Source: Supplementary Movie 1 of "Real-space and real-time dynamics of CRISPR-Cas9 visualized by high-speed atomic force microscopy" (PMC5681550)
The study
The authors use high-speed atomic force microscopy (HS-AFM) in tapping mode to film single, unlabelled Streptococcus pyogenes Cas9 molecules in liquid, alone or with guide RNA and target DNA.

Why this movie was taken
It shows purified wild-type Cas9 without guide RNA or DNA (apo-Cas9), adsorbed on mica treated with aminopropyl-triethoxysilane (AP-mica), in Tris buffer with 100 mM KCl at room temperature. A companion movie shows Cas9 with guide RNA. There is no fluorescent marker: colour reports height above the surface, from black (low) to white (high). Three representative molecules are described as 1st, 2nd and 3rd movies, apparently shown one after another; pixel sizes are 48×45, 50×48 and 54×48. The opening title card gives a scan area of 49 × 39 nm, 0.25 s per frame and ×5 playback; whether these apply to all three clips is not certain. A clock in seconds is printed at top left and may restart with each clip. No domains are labelled.

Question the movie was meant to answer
What shape does a single apo-Cas9 molecule have on the surface, and how does that shape behave over time?

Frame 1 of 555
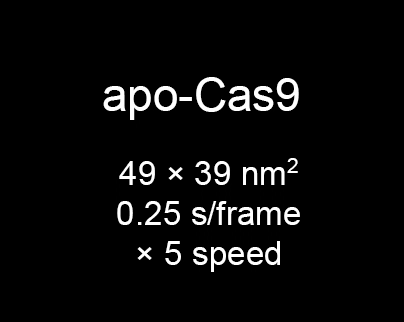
Cas9 is a single protein of about 160 kDa that bacteria use to cut invading DNA. From other structural work, it folds into two lobes: a recognition lobe, which grips the guide RNA and the guide-target duplex, and a nuclease lobe, which carries the HNH and RuvC cutting domains and the region that reads the PAM. An arginine-rich bridge helix and flexible linkers join the lobes. Guide RNA normally slots between them and swings the recognition lobe by several nanometres into a form that can search DNA; without it the enzyme is inactive. Crystal and electron microscopy structures of apo-Cas9 show a defined shape, described as an autoinhibited open form (PMC11791316), but each captures a fixed or averaged state.

Here the protein has neither RNA nor DNA, so the experiment asks whether the lobes hold together unaided or shift relative to each other. The stated 0.25 s per frame would catch slow rearrangements, while faster domain motions would blur into one outline. Adsorption to the amine-coated mica could also restrain the molecule or favour certain shapes, and the tapping tip could disturb it.

No molecule is visible yet: this frame only names apo-Cas9 and gives the scan conditions, so its conformation remains an open question.

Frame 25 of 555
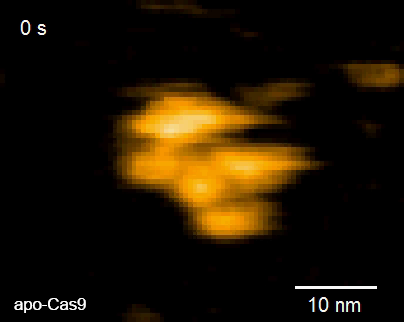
Without guide RNA, this Cas9 molecule lies on the surface as an irregular, loosely joined assembly rather than one compact two-lobed body. At 0 s it has about five raised parts, the tallest at one end, linked by lower bridges and spread over roughly 24 × 18 nm. Crystal structures of apo-Cas9 measure only about 10 nm across, but RNA-bound Cas9 in the companion movie also looks some 16 to 18 nm long, so tip broadening and surface spreading probably explain much of the width. The stronger evidence is the separate peaks, since broadening blurs gaps and the RNA-bound molecule shows one compact, two-peaked body. Probably the domains have moved apart on their flexible linkers, with no RNA to hold the lobes together, although the amine surface may have splayed or partly unfolded the protein.

Several parts taper along the fast scan direction, which suggests segments moving while the tip crosses them, or tip drag. The peaks cannot be assigned to HNH, RuvC or the recognition lobe, and the low patches nearby may be loose segments or other material. One image cannot show whether this arrangement lasts.

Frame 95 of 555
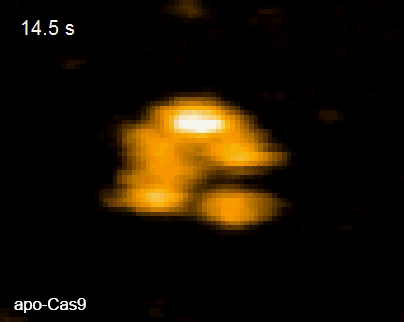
Apo-Cas9 does not hold the arrangement seen at 0 s: over 14.5 s its parts keep shifting relative to one another without settling into a compact two-lobed body. The central parts merge by 2.5 s, spread by 7.25 s, gather beneath a much taller peak at 9.75 s and spread again by 12 s. By 14.5 s they form an arch, with one arm reaching toward the outlying part. The tall end sinks and rises again, as if segments stack and unstack, although height scaling between images could exaggerate this.

The outlying part stays near the same place even when its bridge disappears at 4.75 and 9.75 s. It is probably tethered by a linker too thin or mobile to image, and perhaps pinned to the amine surface; a separate fragment is also possible.

These back-and-forth changes favour thermal motion on flexible linkers over a rigidly splayed protein, but tip disturbance or partial unfolding remains possible. Several intermediate motions are probably faster than one scan.

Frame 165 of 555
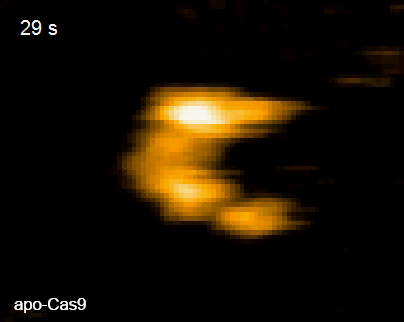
Apo-Cas9 moves repeatedly between an arch, a near-ring and an open C-shaped chain of parts, so its domains still find no stable packing. The arm facing the outlying part nearly closes a ring around a low centre at 17 s and reaches out again by 19.25 s. It is thin at 22.25 s, fuller at 22.75 s, and by 24 to 24.5 s leaves only ragged streaks. From 25 s material extends beside the tall end instead, so the arm has probably folded back onto that end or become too mobile to image. A lower peak then sits near the centre, and the cleft opens at 27 s, fills by 27.75 s and is wide open at 29 s. Streaks mostly on one side could also reflect the tip lagging as it descends.

The tall end is the highest part in every view, although it dips at 17 s and more deeply at 24.75 s, which suggests a folded core and weakens my earlier idea of repeated stacking. The outlying part barely moves, while the lower peak leaves it and meets it again, with no visible link at 21.25, 24.75 and 27.75 s. Their repeated contact favours a tethered domain over a stray fragment, without proving it.

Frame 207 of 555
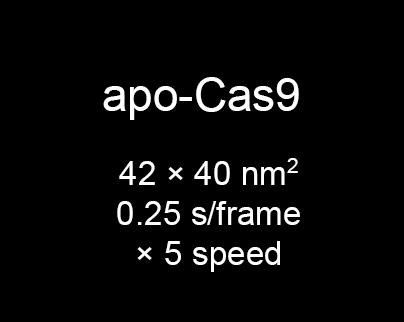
Apo-Cas9 keeps its open C-shaped chain for most of 29 to 36.5 s, so this arrangement lasts for seconds even as its parts fluctuate. The outlying part stays joined to the lower peak in nearly every view, losing its link clearly only at 34.25 s, which strengthens the case for a tethered domain. The arm that once nearly closed the ring comes back only partly: a short knob hangs from the tall end into the cleft at 31.25 and 32.75 s but does not reach the outlying part. Segments partly fill the cleft at 34 s, and thin streaks cross it at 36.25 s, perhaps from a segment moving too fast to image.

The tall end is no longer always the highest part. It loses its peak between 31.75 and 32.5 s, when it turns low and streaky, regains it by 33.5 s and then appears more elongated. Its segments may briefly unstack and regroup, although poor tip tracking could also flatten it, so a steady folded core is less certain.

The chain therefore looks flexible but not shapeless, perhaps partly held by the amine surface. The new title card, with a 42 × 40 nm scan at 0.25 s per frame, introduces the next clip, which can test whether another apo-Cas9 behaves similarly.

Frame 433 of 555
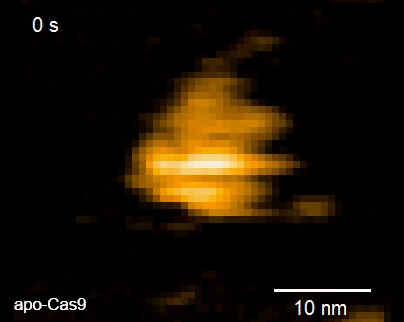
A second apo-Cas9 shows a different kind of looseness: a main body about 16 to 20 nm long with one lobe that repeatedly leaves one end and returns. The lobe stretches away by 4.75 s, making the molecule about 30 nm long, and is packed close at 8 s. From 8.5 to 11.25 s it mostly lies apart, across gaps of up to about 7 nm, then rejoins at 11.5 s. From 17.5 to 19.25 s a lower bridge holds it in a 30 nm dumbbell for about two seconds, and at 19.5 s it disappears within one scan. It is back by 21 s, lies apart again from 22.5 to 23.75 s, and by 28.5 to 29.75 s the protein forms a bent, gathered chain. Repeated returns to the same end favour a domain on a linker too thin or mobile to image; a fragment, or the neighbouring material at the scan edge, remains possible, and the tip could be pulling the lobe out.

The third clip, a 39 × 34 nm scan also at 0.25 s per frame, opens with most of its molecule in one ragged body of roughly 17 × 14 nm, about as large as RNA-bound Cas9 looks in the companion movie but without its clear two-peaked form. Its tallest ridge spans only about three scan lines, some 15 ms, so a segment may have moved, or been nudged by the tip, during scanning. A small outlying part beside it could be a tethered domain or a fragment.

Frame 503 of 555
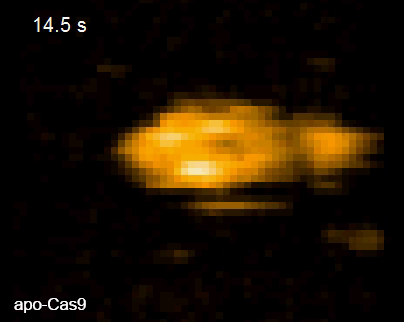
This third apo-Cas9 gathers and comes apart within seconds, so my description of a molecule that keeps its mass together holds only part of the time. At 2.5 s it is a compact body with three peaks, and at 4.75 s and again at 6.75 s its parts surround a low centre. Within the next scan, by 7 s, that ring opens and a large part swings out, its peak roughly 10 nm from the body's at 7.25 s and joined by a lower bridge. By 7.75 to 8 s the rest has also split into several parts, and by 9 s all of them have gathered again. The body stretches and spreads between 9.5 and 11.75 s, is gathered at 12 s, and at 12.5 s splits into two joined halves with paired peaks. From 13.75 s a lobe extends the opposite way, and at 14.5 s it still does so on a low bridge, making the molecule about 26 nm long.

Reversible excursions in different directions suggest domains swinging on flexible linkers without RNA to hold them, although tip pushing could contribute. Whether the same domain moved each time is unclear. The faint outlying part lacks a visible link in most views and does not follow these swings, so here a stray fragment is at least as likely as a tethered domain.

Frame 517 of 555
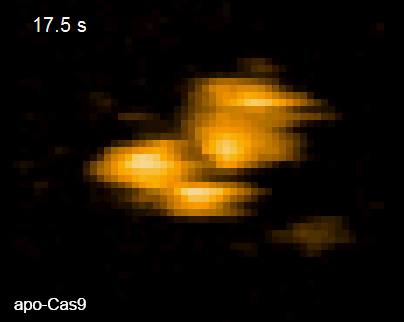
This apo-Cas9 now splits its gathered body into several parts, so the core is no more fixed than the lobe that swung out. The lobe pivots on its bridge through 15.5 s and draws back toward the body at 16 s. By 16.5 s the body has opened: a bent part stays on the far side, while an arm extends beside the lobe. The lobe loses its separate outline by 17 s, probably packing with the arm. At 17.5 s the protein shows four peaks in two pairs, with lower material between them.

Opening within about half a second suggests that weak contacts had held the domains together, with no guide RNA to bridge them. Streaked edges leave tip disturbance possible, and two pairs need not be the recognition and nuclease lobes.

The faint outlying part shifts roughly with another faint spot across the molecule, probably through surface drift, which further favours surface-bound material over a tethered domain. The first molecule's open chain now looks less exceptional.

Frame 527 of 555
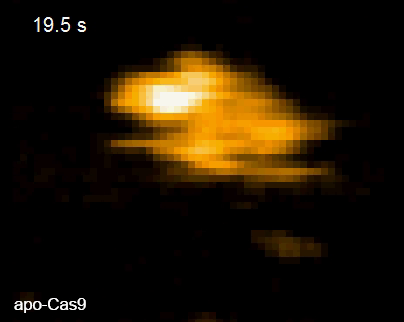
Apo-Cas9 takes up a two-part form twice within about a second, closing in between, so even its most bilobed shape is short-lived. Each pair of peaks draws together by 18 s, leaving two bodies joined by a low bridge. The bodies touch at 18.25 s, bend together at 18.5 s and by 18.75 s pack into one body with its peaks side by side. They are apart again on a thin bridge at 19 s, and by 19.25 s, one scan later, have closed into a single body around a small low spot. The return to nearly the same two bodies suggests that each stays largely intact while the contact between them forms and breaks. They could be the recognition and nuclease lobes, but no RNA is present to fix their spacing, and their identity cannot be read from the outline.

At 19.5 s a much taller peak stands on the side away from the faint outlying patch, with only ragged streaks on the near side. A domain has probably folded on top of another while neighbouring segments became mobile; tip pushing or partial detachment from the surface could look similar. The patch does not follow this rearrangement, again favouring separate surface-bound material.

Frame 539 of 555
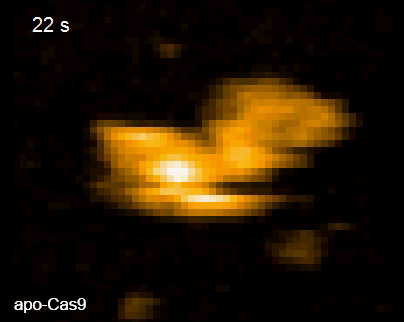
Apo-Cas9 holds itself together for about two seconds, then springs open within a single scan, which again suggests weak contacts between domains on flexible linkers. The tall peak of 19.5 s lasts through 19.75 s, subsides at 20 s into a body with three peaks, and a tall peak stands near the same side again at 20.25 s, so any stacking comes and goes rather than locking. Through 21.75 s the protein stays gathered while its interior keeps shifting: it flattens around low spots at 20.75 s, then carries a tall ridge with a knob beside it from 21 to 21.5 s, the longest-lived arrangement of this stretch.

By 22 s it forms an open V. A broad, lower lobe meets a taller, multi-peaked part through a thick neck rather than the thin bridge seen earlier, so this is a second, different two-part form, not a return to a fixed bilobed state. A thin ridge tapering along the scan direction leaves tip disturbance possible.

The faint patch shifts by only about 1.5 nm as the protein opens toward it, further favouring separate surface-bound material.

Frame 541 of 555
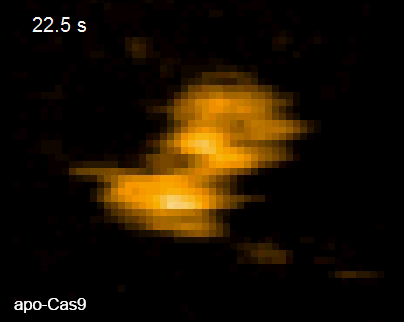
Apo-Cas9 stays in two parts for another half second but bends at the neck, so this form behaves like two bodies joined by a flexible hinge. The broad, lower lobe keeps roughly its shape and the raised part beside the neck, and shows a small low spot at both 22 and 22.5 s, so it is probably a folded unit. The taller part changes more: its peaks regroup at 22.25 s, when it lies closer against the lobe, and by 22.5 s it has swung a few nanometres away, leaving a thinner neck with low material beside it.

Both faint surface spots shift sideways, which accounts for most of the lobe's apparent movement but not for the taller part's swing. At 22.25 s that part is cut off sharply between neighbouring scan lines, so a segment probably jumped during the scan, on its own or pushed by the tip. Without RNA bridging them, the two parts seem free to change angle, though neither can be identified as a particular lobe.

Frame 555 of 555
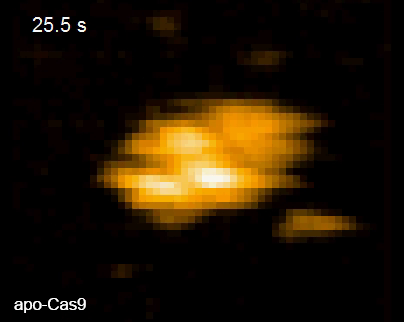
Apo-Cas9 closes, reopens and closes again, switching where its two parts touch. At 22.75 s they meet at two places around a small low spot. By 23 to 23.5 s they have drawn apart, keeping only a low strip at one end of the taller part. At 24 s both split into two peaks, and by 24.25 to 24.5 s the join has shifted toward the taller part's opposite end. The protein is gathered at 24.75 s, but at 25 s a cleft stands open on the side where the parts met at 23 s. By 25.5 s it has filled, leaving a gathered body with three tall peaks and the lower lobe packed alongside.

This switch weakens my single-hinge reading: domains probably make and break weak contacts at several places, two of them visible at once at 22.75 s, while thin linkers keep them together. The broad lobe also splits and flattens, so calling it a folded unit was too firm. Streaked edges leave tip disturbance possible.

The faint patch looks taller but still roughly follows surface drift, so its origin stays open. The three molecules show no single lasting shape without RNA, although adsorption and tip forces may add to that flexibility.

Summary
Cas9 is one protein chain whose recognition and nuclease lobes are joined by a bridge helix and flexible linkers. In other structural work, guide RNA sits between the lobes and fixes a form that can search DNA. Without RNA, the first molecule began as about five linked parts (0 s), formed an arch (14.5 s), nearly closed into a ring (17 s) and lost most of one arm by about 24 s. An open C-shaped chain then held for most of 29 to 36.5 s.

The second molecule had a lobe that repeatedly left one end of its body and returned: apart for most of 8.5 to 11.25 s, a 30 nm dumbbell from 17.5 to 19.25 s, apart again from 22.5 to 23.75 s. The third was more often gathered, but a part swung out at 7 s and a lobe extended the other way from 13.75 s. It formed two bodies at 18 s, closed at 18.75 s, reopened at 19 s and closed at 19.25 s. It opened into a V at 22 s, shifted its joining point by 25 s and gathered again at 25.5 s. Domains probably make and break weak contacts while linkers keep them together.

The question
Apo-Cas9 on this surface has no single lasting shape: it ranges from a gathered body to an open chain or two joined parts, changing within one scan or holding for several seconds. Frame 165 (29 s) shows the open chain and frame 340 (19.25 s) the second molecule's dumbbell. In the third clip, frame 503 (14.5 s) shows an extended lobe, frame 527 (19.5 s) a rearranged body with a tall peak, and frame 555 (25.5 s) a regathered one. RNA-bound Cas9 in the companion movie, on the same kind of surface, is the control: one molecule's aligned images stay almost identical over 8 s (correlation 0.98), while apo-Cas9 falls to about 0.7 to 0.85 over 10 s. Surface and tip alone therefore do not make every Cas9 look mobile.

The movie answers clearly that the imaged shape varies, but only partly what shape the free protein has. In solution, single-molecule FRET across one labelled pair found about 94 to 96% of apo-Cas9 in one state at 75 to 125 mM KCl, with few transitions (PMC11791316). Either that pair misses most of these motions, or adsorption, tip force or partial unfolding adds to them. Few molecules are shown, domains are unidentified and faster motions are unresolved.

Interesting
First, the third molecule's two parts touched at two places at 22.75 s, at one end of the taller part at 23 s and toward the other end by 25 s. Several weak interfaces may therefore replace one hinge. I am moderately confident in the switch but less so in its cause. Disulfide locks at chosen interfaces, imaged at several tip forces, would test it.

Second, the first molecule's C-shaped chain lasted about 7 s, whereas the others opened and closed within a few seconds; its images also stayed more alike over 10 s (0.85 against about 0.72). This could reflect metastable conformations or different surface attachment, and confidence is low with so few molecules. Dwell times from many molecules on different surfaces, plus FRET between several domain pairs, would help. Adding guide RNA during imaging would show whether open forms can still assemble.

Third, the first molecule's outlying part stayed nearby while its bridge vanished and returned, and the second molecule's lobe kept coming back to the same end. Both suggest domains on linkers too thin or mobile to image. Confidence is moderate; fragments remain possible. Domain deletions or a bulky tag on one domain could identify them.

